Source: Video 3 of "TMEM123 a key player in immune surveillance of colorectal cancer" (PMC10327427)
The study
The authors examine the membrane protein TMEM123 in human T lymphocytes, and co-culture T cells with colorectal cancer cells or tumoroids to ask what it does.

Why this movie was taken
It belongs to the live co-culture experiments. Human T cells (most likely CD8+) carrying a fluorescent anti-TMEM123 antibody (red; Qdot705 in the paper) were added to HT-29 colorectal cancer cells. The grey image is transmitted light. The text also mentions CFSE labelling, but no such channel is visible in the frames. In the matching figure, a yellow outline marks a group of cancer cells and yellow arrows mark anti-TMEM123 signal on T cells; the yellow oval in the last frame is not explained. Single panel. Printed clock 0 to 600 min, 61 frames, so about 10 min apart, although the text describes 3 h intervals. Scale bar 25 µm. The T-cell source is unclear: patient tumour samples or activated healthy-donor blood.

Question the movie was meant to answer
How do the T cells behave around the cancer cells, and where is the TMEM123 label over time?

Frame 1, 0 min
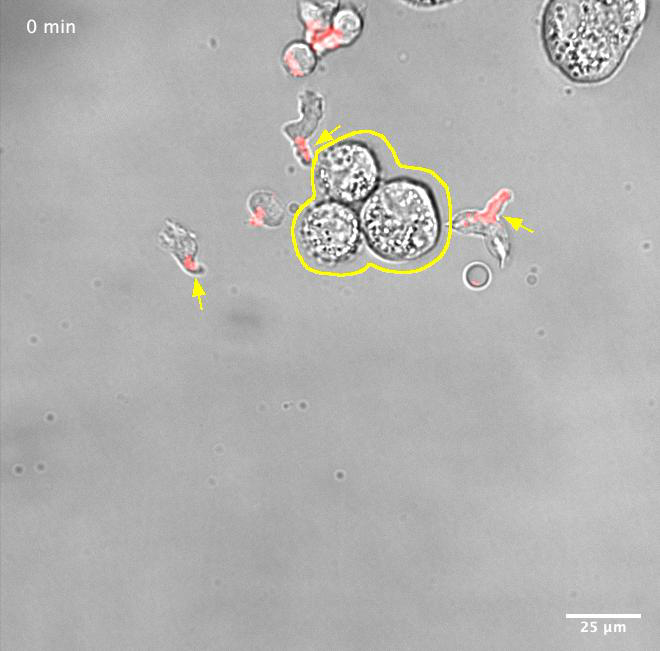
The T cells here are already polarised and crawling-shaped beside a small HT-29 group, with TMEM123 gathered at one part of each cell rather than spread around its membrane. Three rounded, granular cancer cells, each about 20-25 µm across, adhere to one another inside the outline. The T cells are roughly half as wide, and several are stretched with narrow protrusions, while others remain round.

T cells normally search by actin-driven crawling, with a leading edge in front and a myosin-contracted uropod behind. If they recognise antigen on a target, they stop and build a synapse through which they can deliver cytotoxic granules. TMEM123 is a mucin-like membrane glycoprotein, and other proteins of this kind often collect in the uropod. The movie can test whether TMEM123 marks the front, rear or contact side as T cells move. Antibody cross-linking could itself contribute to the clustering.

So far the label has no fixed relation to the tumour: it lies at the near end of the T cell above the group, but mostly in a protrusion pointing away on the opposite side, where two T cells may overlap. Farther off, label concentrates between clustered T cells. One still frame cannot reveal direction of travel, and the cancer cells look intact.

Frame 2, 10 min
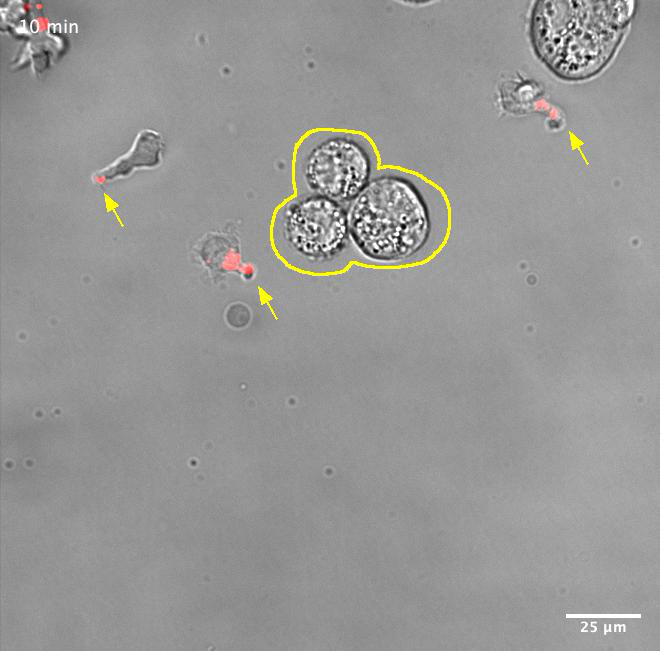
The T cells are scanning rather than settling. Within 10 minutes those beside the HT-29 group have left their positions, and no T cell now touches it. Crawling T cells commonly cover several micrometres per minute, enough to swap neighbours between frames, so I cannot match individuals. The apparent contacts at 0 min were therefore probably brief encounters, without the sustained arrest expected of a stable killing synapse.

TMEM123 now has a clearer position. In all three marked T cells it sits in a narrow stalk or at its tip, opposite a broad body that is ruffled or spiky in two of them. That asymmetry fits a uropod behind an actin-rich front, where myosin contraction and cortical flow could sweep the glycoprotein (or antibody-clustered protein) rearward. Direction of travel is still inferred from shape. The T cell nearest the group has its labelled end on the tumour-facing side without contact, so it may be moving away. The cancer cells remain round, granular and adherent, with no visible damage.

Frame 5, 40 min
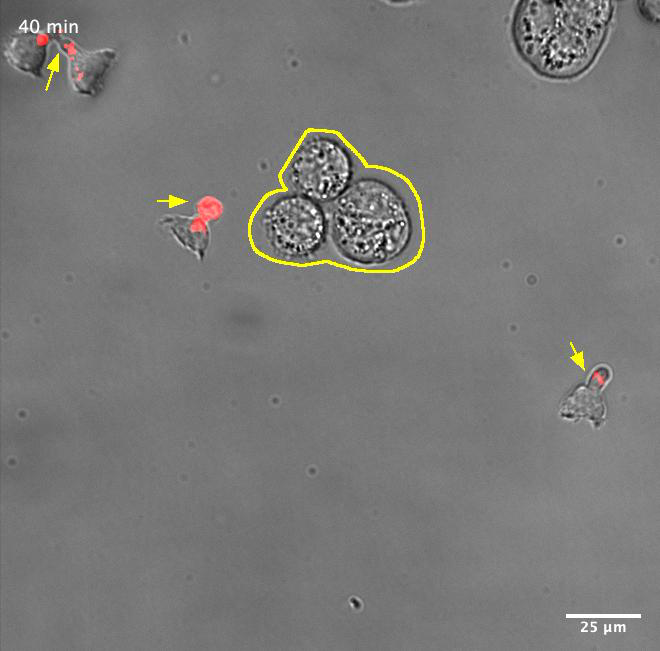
The T cells are still patrolling, and TMEM123 stays at their narrow end. At 20 min one T cell lies against or just beside the HT-29 group with its unlabelled body nearest the cancer cells and TMEM123 in its stalk; ten minutes later it has gone. That short visit argues against a stable killing synapse with TMEM123 gathered at it.

At 30 and 40 min a T cell carries a strongly labelled sphere, about 8-9 µm across, on its labelled end. If this is one cell, it covered roughly 100 µm in 10 minutes (fast but possible) with the sphere trailing, which supports a rear uropod. The sphere may be a small cell or dying fragment held by uropod adhesion molecules, or a swollen uropod; if dying, its label could be nonspecific antibody uptake.

Two distant T cells also meet at their labelled ends. In other work, uropods mediate lymphocyte-lymphocyte contacts, so this could be such a junction. The cancer cells remain adherent and intact.

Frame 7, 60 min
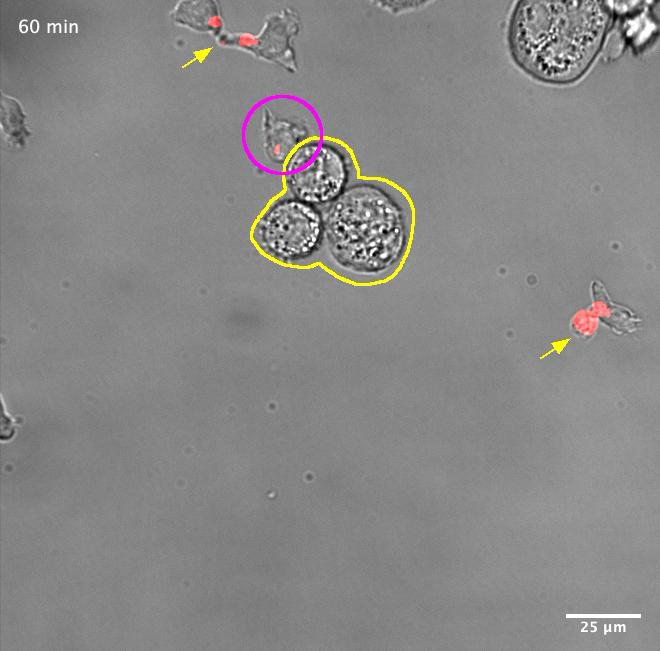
One scanning T cell has now reached the HT-29 group, and its TMEM123 seems to have repositioned. At 50 min the circled T cell extends its unlabelled front toward the group with TMEM123 behind; at 60 min it lies against one cancer cell. Only a small patch remains, on its tumour-facing side, while the narrow protrusion pointing away is unlabelled. The cell may be dismantling its front-rear polarity on contact, as T cells do when forming synapses, or it may simply be turning. Reduced label could also reflect internalisation or focus, and one contact frame cannot show arrest. The cancer cells remain intact.

The sphere-carrying T cell apparently travels about 65 and then 100 µm in successive intervals with the labelled sphere trailing, strengthening the rear-uropod reading.

The apparent T-cell pair travels while still joined by TMEM123-rich stalks. Its near-mirror symmetry and central knob at 50 min also suggest daughter cells sharing a late division bridge, an alternative to uropod adhesion.

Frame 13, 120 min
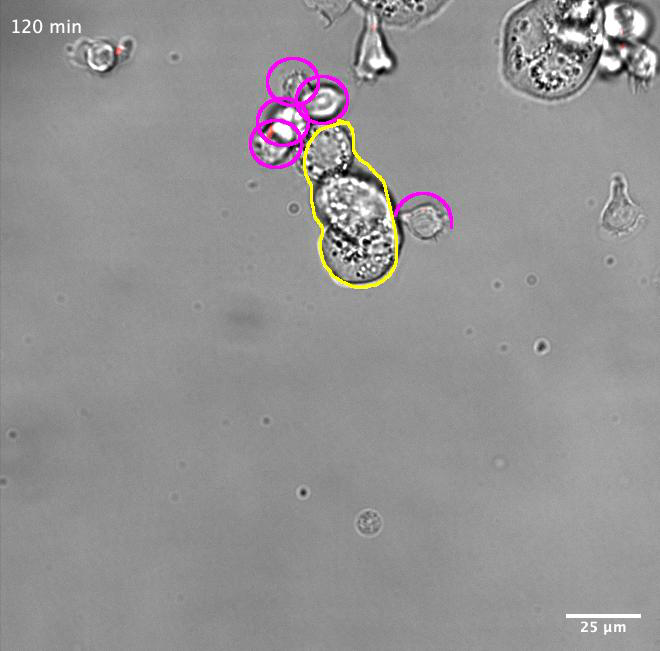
The T cells have switched from brief visits to collective engagement. The first T cell stays at the cancer cell through 80 min, rounding up by then. At 70 min its labelled end tapers toward the tumour, so turning to attach by the uropod now seems likelier than my suggested polarity breakdown.

Nearby, several T cells form a rosette, with TMEM123-rich poles joined at its centre and bodies pointing outward. Division cannot easily explain so many partners, favouring uropod adhesion, although bivalent antibody could also glue labelled poles together. The rosette probably then docks: three or four T cells occupy the tumour edge from 90 min, and by 100-110 min TMEM123 lies between them and close to the cancer cell. It could mark T-cell junctions, tumour contact or both.

By 120 min a fifth T cell touches the opposite flank with little label. The HT-29 cells have rearranged from a triangle into a compact, overlapping column, perhaps through T-cell pulling or their own adhesion. No blebbing or lysis is visible, so killing is not shown.

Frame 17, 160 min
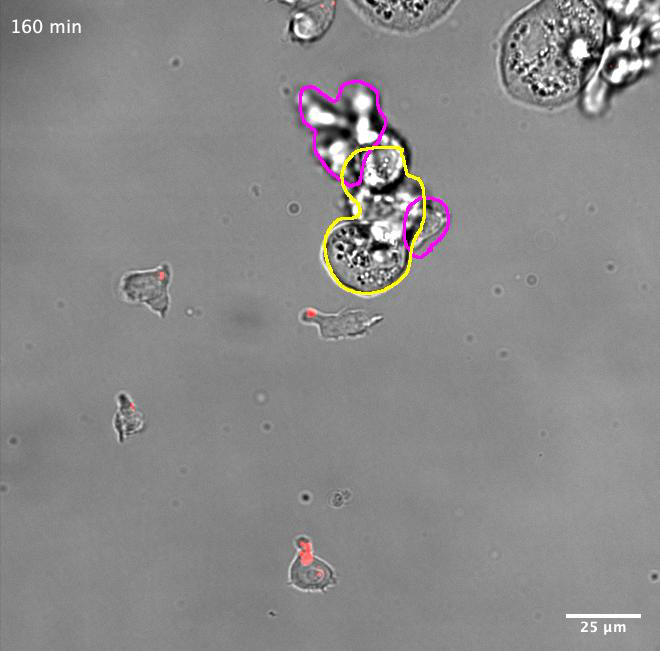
The T cells are now holding on to the HT-29 group rather than visiting it. The rosette stays docked at the upper cancer cell for all 40 minutes, and a T cell remains on the opposite flank, flattening against it by 160 min. Synapses typically last this long, although adhesion alone could do the same. The rosette and upper cancer cell shift together by roughly 15-20 µm while the lowest cancer cell hardly moves, bending the column, so the contact probably bears force.

At 130 min TMEM123 still lies at the rosette's hub beside the cancer cell, but from 140 min none is visible there. The flank cell shows only faint specks, first on its tumour-facing side. The rosette rises out of focus, which could hide label, and some free T cells also lack it, so loss on contact is unproven. Other free T cells keep strong TMEM123 in the uropod neck; spots within some bodies may be internalised antibody.

The upper and middle cancer cells look compressed or overlain, but no clear lysis is visible.

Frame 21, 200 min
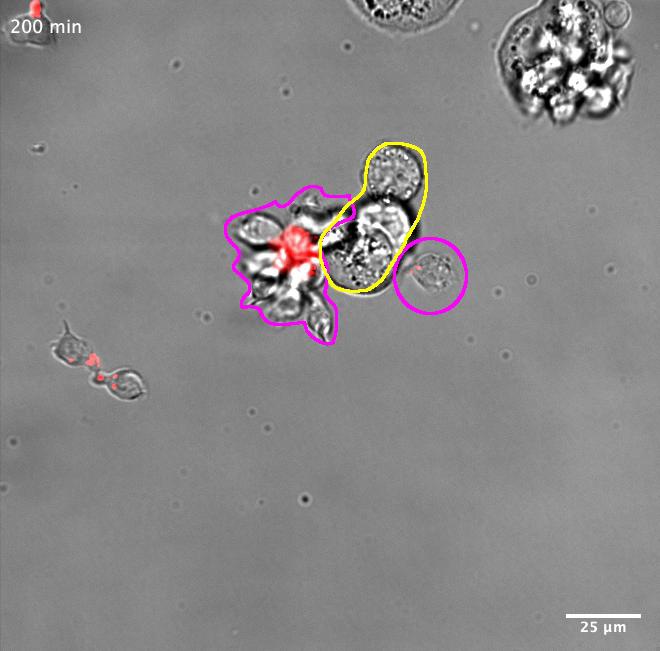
The T-cell rosette is migrating along the HT-29 group and growing, so its hold looks mobile rather than fixed like one arrested synapse. At 170 min T cells seem to lie over the upper and middle cancer cells; by 180 min they sit beside the lowest one. A separate TMEM123-centred rosette appears nearby at 190 min, and by 200 min it is gone and the docked rosette is larger, so the two probably merged.

TMEM123 returns to the docked rosette's hub, first as separate patches and then as a mass about 15 µm across beside the cancer cell. Loss of label on contact, raised earlier, now looks less likely than focus or a change of T cells. The hub's position fits adhesion between uropods, although antibody cross-linking remains possible. The flank T cell changes shape nearby, with only faint label facing the tumour.

The upper and middle cancer cells reappear rounded, so they had probably been overlain, and no lysis is evident. A neighbouring large cancer cell becomes covered by bright lumps, either T cells or blebs.

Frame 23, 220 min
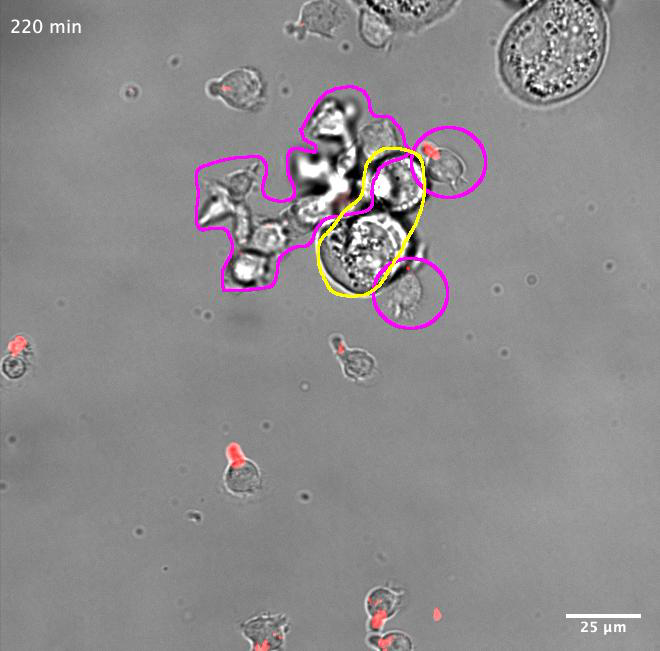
The docked T-cell rosette keeps creeping along the HT-29 group, then loosens into a branched chain. At 210 min it is compact, with its TMEM123-rich hub facing the junction between the upper and lower cancer cells. By 220 min it has opened, with one arm reaching over the upper cancer cell and another trailing away. T cells nearby at 210 min may have joined, or the rosette may be shedding members. Only a dim patch remains at the hub, which fits separating uropods, though these cells are also out of focus.

The flank T cell stays attached with specks of TMEM123 on its tumour-facing side and its ruffled front pointing away. That suggests tethering by the rear, unlike a classic synapse. A newly arrived T cell carries a strong TMEM123 cap beside the upper cancer cell.

The middle HT-29 cell has slid largely over the lowest one, so the "lower cancer cell" is now an overlapping pair, not a single cell. The neighbouring cancer cell sheds its lumps and emerges smooth and intact, so they were probably T cells, not blebs. No lysis is visible.

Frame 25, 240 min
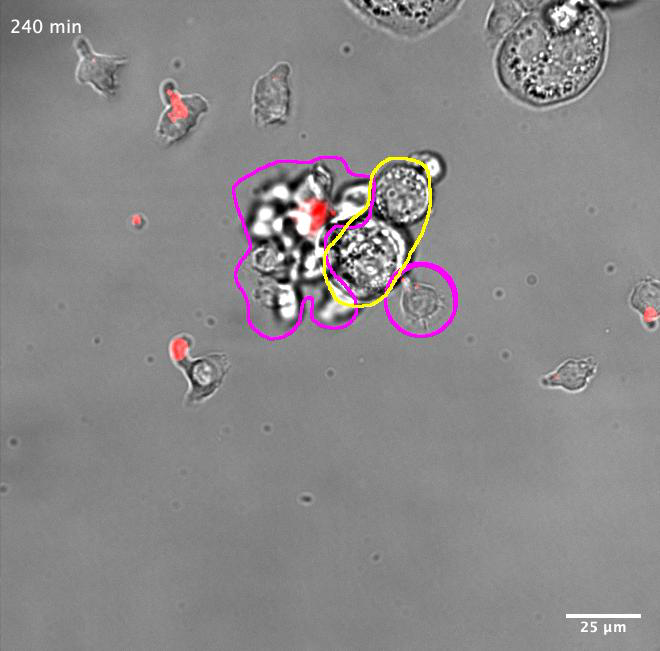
The T-cell rosette pulls itself back together and then spreads over the tumour edge, so the open chain at 220 min was a passing shape and not the break-up I suggested. By 230 min the T cells form a compact, raised ball beside the upper cancer cell with TMEM123 bright again at its centre. By 240 min they extend down the side of the lower cancer cell, while the hub stays near the junction between the two. Repeated opening and closing around one labelled centre fits motile cells tethered by their uropods, though cross-linking antibody could also hold them together.

The flank T cell now shows its tether clearly: a narrow stalk reaches the lower cancer cell, with TMEM123 specks in and near it, and its spiky body points away. This strengthens rear attachment over a classic synapse.

The strongly capped T cell has left the upper cancer cell. A bright sphere about 10 µm across now sits there, either a rounded T cell or a bleb. The upper cancer cell and the overlapping pair below it otherwise look intact, and no HT-29 cell has been lost.

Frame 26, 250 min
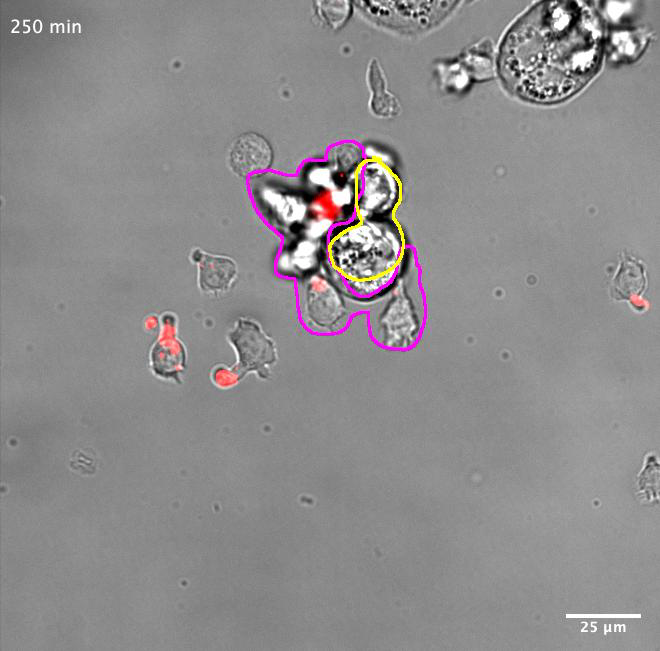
The T cells stay tethered as a multicellular cluster, now gripping the tumour from two sides. The raised rosette opens into a star, with bodies radiating from a TMEM123 hub that still faces the cancer-cell junction. Below it, a second T cell now borders the lower cancer cell with TMEM123 at its tumour-facing pole. The flank T cell stretches away from its own tapered, faintly labelled tip. Two cells in the same orientation strengthen the case for uropod attachment, with actin-driven fronts pulling outward, though either could still be forming a contact-side cap.

The upper cancer cell shifts about 7 µm toward the rosette and looks narrower and less granular. The T cells probably drag or roll it; overlap or focus could also explain its look, so early injury is unproven. The sphere beside it has become an elongated body, which favours a T cell over a bleb.

A pale, round, unpolarised cell appears beside the rosette, perhaps a T cell dividing or dying. More unlabelled T cells surround the neighbouring large cancer cell.

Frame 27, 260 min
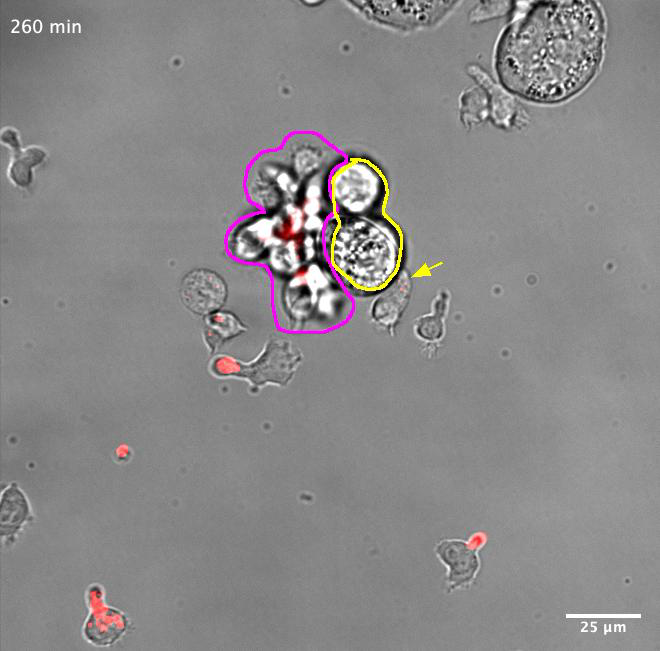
The T-cell rosette is still recruiting. Its single TMEM123 hub has become a branched seam about 25 µm long, with at least six or seven bodies radiating outward. The T cell below it at 250 min now appears built into the rosette, its labelled pole at the seam's lower end. That pole was therefore probably reaching for other T cells rather than gripping the tumour from a second side, as I suggested. This favours uropod-to-uropod adhesion over a tumour synapse, though antibody cross-linking could act alike.

The flank T cell remains attached at its tapered end, with only faint TMEM123 specks.

The pale round cell seems to have moved nearly 50 µm without polarising, and now touches a T cell whose label lies near that contact. If it is the same cell, the T cell probably towed it by its uropod.

The upper cancer cell is round again, so its narrowing was overlap or reversible deformation. It looks bright and less granular, perhaps from focus; lysis is not evident.

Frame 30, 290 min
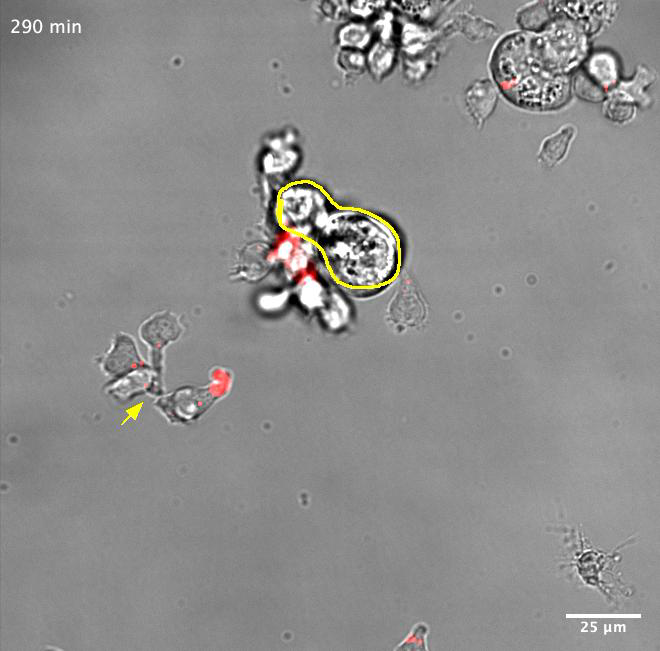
One T cell has probably divided beside the tumour. The pale round cell at 260 min, about 14-15 µm wide, is replaced by 270 min by two round cells of about 11 µm, close to the volume expected of two daughters. This resolves my dividing-or-dying question in favour of division. By 280 min both sit near the rosette with only specks of TMEM123. By 290 min no round pair remains, so they have probably repolarised into the small T-cell group below.

The rosette keeps its TMEM123 hub against the cancer cells but thins to about five or six visible members. The upper cancer cell swings some 20 µm toward it around the lower one, probably pulled by tethered, crawling T cells. It looks smaller, perhaps overlain; lysis is not evident. The flank T cell now hangs by a thin tip bearing a TMEM123 speck, again suggesting uropod tethering.

The large neighbour shows an internal boundary from 270 min and a rounded second cell by 290 min, so it was probably several overlapping cancer cells. More T cells gather there.

Away from the tumour, a small spiky cell appears at 290 min, its fine, partly beaded processes spanning about 30 µm. Dying leukocytes can extend such processes (PMC4490561), but a living, spreading cell could look similar.

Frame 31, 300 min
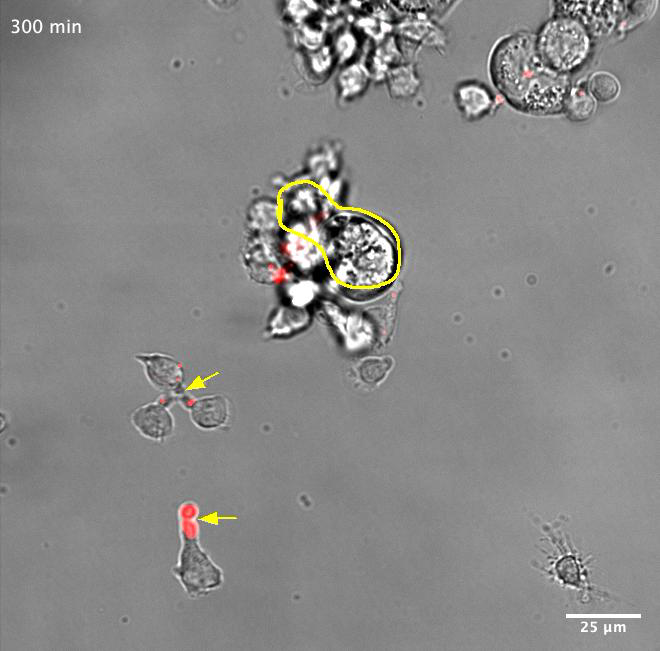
The T cells form a miniature rosette that shows the adhesion mode clearly. The three weakly labelled T cells of the small group, already linked at 290 min, now radiate from one shared point, joined by narrow stalks with TMEM123 specks in or beside them. A division bridge cannot readily join three cells, so uropod-to-uropod adhesion fits best. The strongly labelled T cell, which had touched the group with its unlabelled front, has apparently left and crawled about 55 µm, trailing TMEM123 in two beads on a stalk. Sparse label at the junction and abundant label on the free cell weaken antibody cross-linking as the only glue, though they don't exclude it.

At the tumour, the large rosette broadens and its TMEM123 hub splits into patches, one between the cancer cells. The flank T cell flattens beneath the lower cancer cell, with specks toward both ends, so its simple rear tether has loosened or changed. At the large neighbouring cancer cell, a T cell now points a labelled pole inward. The lower cancer cell remains intact; the upper is too overlain to judge injury.

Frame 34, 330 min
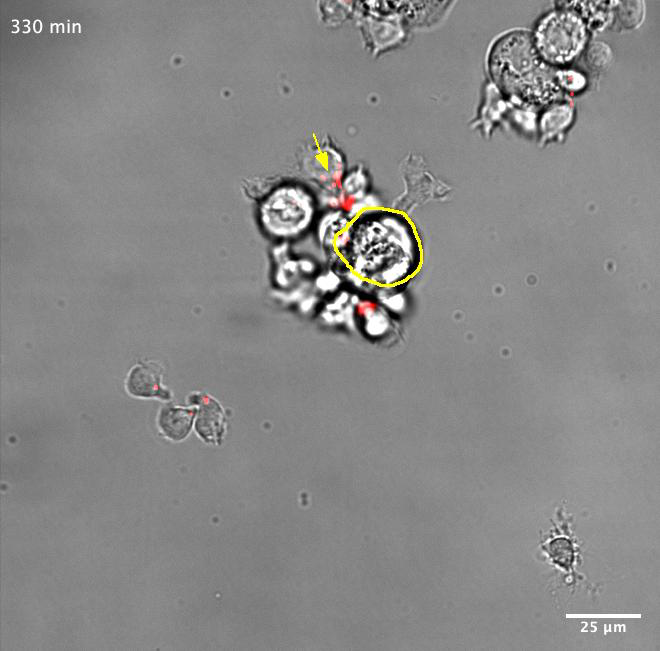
The T cells now wrap around the lower HT-29 cell instead of holding it from one side. Their rosette tightens around its TMEM123 hub at 310 min, spreads beneath the cancer cell by 320 min, and by 330 min has split TMEM123 between an upper junction and a separate lower patch. Uropod links probably break and re-form as each cell's front pulls outward.

A round, unpolarised cell about 17 µm wide emerges at the rosette's outer side by 320 min, with label across and beside it, and is nearly unlabelled by 330 min. It could be the upper cancer cell pulled free, which is no longer outlined, or another T cell entering division. The outlined cancer cell gains a bright rim, but overlying T cells or focus could explain that, so injury is unproven.

The free trio stays stalk-to-stalk through 320 min and is loosening by 330 min. At the large neighbour, a T cell presents its labelled tail at 310 min, then a second joins at that label, so tails can face tumour and T cells together.

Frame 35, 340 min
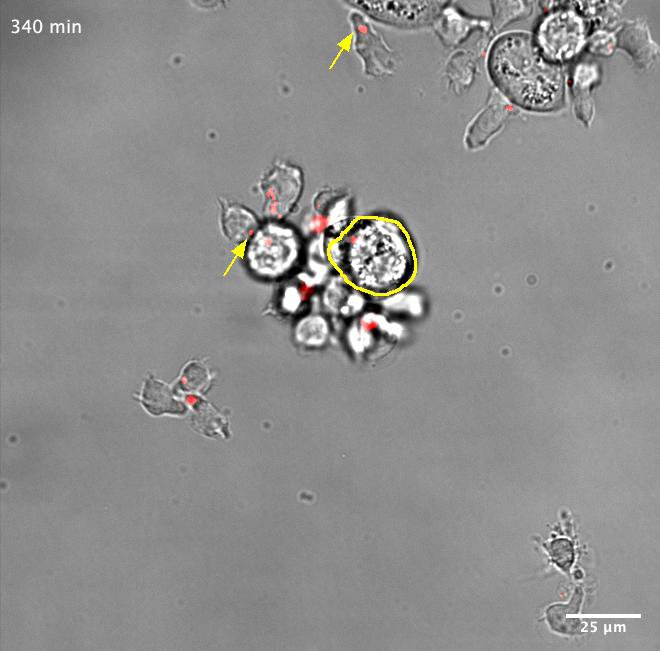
The T cells here use their TMEM123-rich tails to hold targets as well as one another. Two T cells now abut the round, unpolarised cell beside the rosette with labelled ends inward, one through a broad neck and with its ruffled body outward. At the large neighbouring cancer cell, a smooth-fronted T cell is anchored by a tapered, labelled tip, and another points its labelled narrow end at the cancer cell beyond. Such repeated orientation fits uropod tethering while actin-driven fronts pull away, though a contact-side cap isn't excluded.

The rosette's TMEM123 now forms about three separate foci, so it probably works as several small, linked junctions. The trio has regained a bright shared junction, so its loosening at 330 min was transient.

The round cell remains undivided and about 18 µm wide, leaving its identity open. The outlined cancer cell loses its bright rim and stays round and granular, making injury less likely.

